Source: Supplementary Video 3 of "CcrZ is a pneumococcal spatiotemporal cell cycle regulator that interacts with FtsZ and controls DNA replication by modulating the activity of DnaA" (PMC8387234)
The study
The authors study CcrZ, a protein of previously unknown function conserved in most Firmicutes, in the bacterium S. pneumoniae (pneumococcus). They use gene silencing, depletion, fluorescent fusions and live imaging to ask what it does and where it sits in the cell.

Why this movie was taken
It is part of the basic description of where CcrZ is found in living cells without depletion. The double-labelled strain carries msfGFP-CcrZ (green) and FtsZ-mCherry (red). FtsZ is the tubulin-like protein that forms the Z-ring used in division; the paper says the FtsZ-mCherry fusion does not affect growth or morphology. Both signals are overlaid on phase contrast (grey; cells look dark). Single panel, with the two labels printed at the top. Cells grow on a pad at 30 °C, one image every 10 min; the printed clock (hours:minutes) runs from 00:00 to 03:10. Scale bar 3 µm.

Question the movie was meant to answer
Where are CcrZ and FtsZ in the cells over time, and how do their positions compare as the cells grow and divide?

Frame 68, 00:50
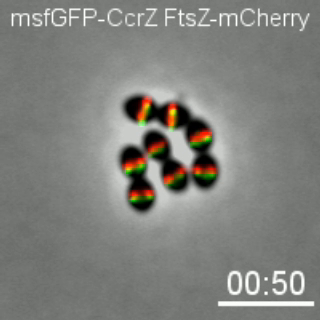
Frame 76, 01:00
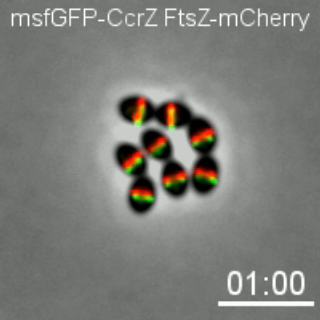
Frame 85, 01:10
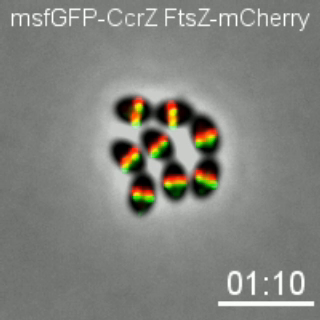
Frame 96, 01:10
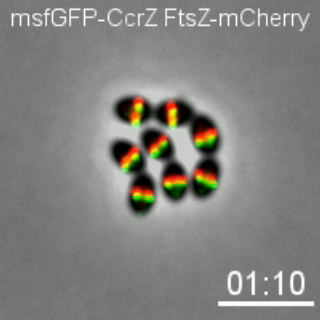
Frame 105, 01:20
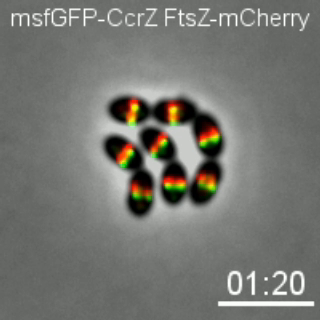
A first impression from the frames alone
A large share of CcrZ stays as a compact spot at the closing septum after much FtsZ has moved, then leaves within one sample. Seen: CcrZ condenses to a spot at deep waists while FtsZ already bands the daughter equators. The notes measure a higher CcrZ than FtsZ share at the waist in 34 of 37 dividing-cell measurements, averaging about 32% against 20% once three bands are present, and no excess in cells with one open ring. The inner lower cell's spot is gone by 02:10 as its weak daughter gains CcrZ. Known: in pneumococcus FtsA and EzrA leave with FtsZ, while SepF and ZapA stay at the septum until late. Inference: CcrZ has two pools, one moving with nascent FtsZ rings and one held by a late septal component. If CcrZ acts on replication through DnaA, as published, its late release might tie activity at the new equators to septum closure. This lag is not predicted by CcrZ simply binding FtsZ.

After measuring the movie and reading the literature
CcrZ is enriched at closing septa over FtsZ
In 20 of 22 measurements of dividing pneumococci in one movie, a larger share of the replication-control protein CcrZ than of its partner FtsZ was at the closing division wall, although the paper describes the two as moving together.

What could not be tested comes first: there are no swapped fluorophores, no second two-colour time-lapse, no unprocessed images and no sampling finer than 10 min. The holder of CcrZ and any effect on replication are therefore open.

As a pneumococcus divides, FtsZ moves from the closing septum to rings at the daughters' equators. CcrZ, which binds FtsZ and promotes DNA replication, is said to colocalize with it throughout. This movie shows a modest departure.

Green lies about 4 px (0.13 um) below red at all 20 time points. Once corrected, single rings superimpose and excess green is seen at deep waists. In 22 three-band measurements from 16 divisions the waist holds 30% of banded CcrZ and 19% of FtsZ; CcrZ is ahead in 20. The comparison between daughters shows no bias (10 of 22). Registration error and added background do not remove the effect. In 11 of 22, a daughter ring beats the waist in FtsZ but loses in CcrZ, which display scaling cannot create. Within cells the waist is about two-fold richer in CcrZ relative to FtsZ than the daughter rings.

Evidence against: two measurements show no excess. The 22 were chosen after a looser pass of 33 pairs, of which 28 favoured CcrZ, 2 were equal and 3 went the other way. Against one-ring cells, waists carry 1.99x and daughters 0.95x the expected CcrZ, but earlier daughters read about 0.86 and later ones about 1.22, so the reference drifts and a small delay in joining new rings is not excluded. Fig. 2e, with 699 cells, shows almost complete overlap.

The other movie able to test this, 3D-SIM Video 4, shows a CcrZ dot at 1 of 3 junctions, with 9% of a ring's signal against 1% for FtsZ. It is one cell pair.

The first reader's wording needs trimming: FtsZ persists at most of these waists, and loss can take two samples. "Two pools", a late septal holder and replication timing are inference.

The source says CcrZ remains near the old site with the replisome until replication is complete, which predicts lingering, but it never separates CcrZ from FtsZ. The nearest paper opened, PMC6386697, reports residual EzrA and FtsA at septa after most FtsZ has left, and later departure of PBP2x, FtsW, StkP and GpsB. What is left as new is that CcrZ shows this too, and by how much.

Verdict: real enrichment about 75% likely, in this one colony and strain; a new case of a known kind; mechanism open. Faster registered imaging with swapped fluorophores, alongside EzrA and DnaN, would decide.

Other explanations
Channel misregistration: real (4 px), but corrected data show the effect more often (20 of 22) than raw (17 of 22). Under 5% as whole cause.
Clipping, saturation or background: added green offsets do not remove it, and rank reversals in 11 of 22 survive any monotonic scaling of a channel. About 5%.
Deconvolution: Methods say signals were deconvolved when appropriate; nonlinear sharpening could exaggerate a compact spot; not testable from the overlay. About 10%.
Focus or chromatic depth difference between a small central spot and a wide ring: not testable; the single SIM dot argues weakly against. About 10%.
Fluorophore maturation: if older molecules are enriched at the old septum, slow mCherry should favour red there, opposite to what is seen (established knowledge plus inference); no swap available. Under 5%.
CcrZ joining new rings late: daughters 0.95x overall, but about 0.86 in the earlier measurements. Possible minor contributor, about 25% that it adds something.

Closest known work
Nearest, opened (passages): PMC6386697. Pneumococcal FtsZ, FtsA and EzrA relocate at about the same time, with residual EzrA and FtsA at septa when most FtsZ has migrated; StkP, GpsB, DivIVA, MltG, PBP2x and FtsW stay until late. Left as new: CcrZ as another partial late leaver, with a per-cell size (share 0.30 vs 0.19). It also corrects the first reader's statement that FtsA and EzrA simply leave with FtsZ.
PMC8687745, opened (passages): ZapA, ZapJ and SepF reach equatorial rings late; CcrZ is linked to early Z-ring formation and replication; no CcrZ-FtsZ lag in the passages read.
PMC8387234, source, opened: CcrZ remains near the old site with the replisome, yet is said to colocalize with FtsZ throughout.
PMC9135335 and PMC12369353, not opened (search result): CcrZ and replication initiation in B. subtilis.

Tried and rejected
Raw overlay positions, because of the fixed 4 px offset. First pass of 33 loosely placed pairs with zones set from phase brightness (28 for, 2 equal, 3 against), replaced by 22 auto-centred three-band cases. Background offset and registration error rejected as main causes. Late joining at new rings reduced to a possible minor part, not fully rejected. Whole-frame matched-red comparison showed no division-stage shift and is uninformative about waists. Video 8 shows CcrZ-mKate2 between daughters at 32:30-42:30 but lacks FtsZ and was not used as proof. Two scripts failed on library versions and were rewritten.

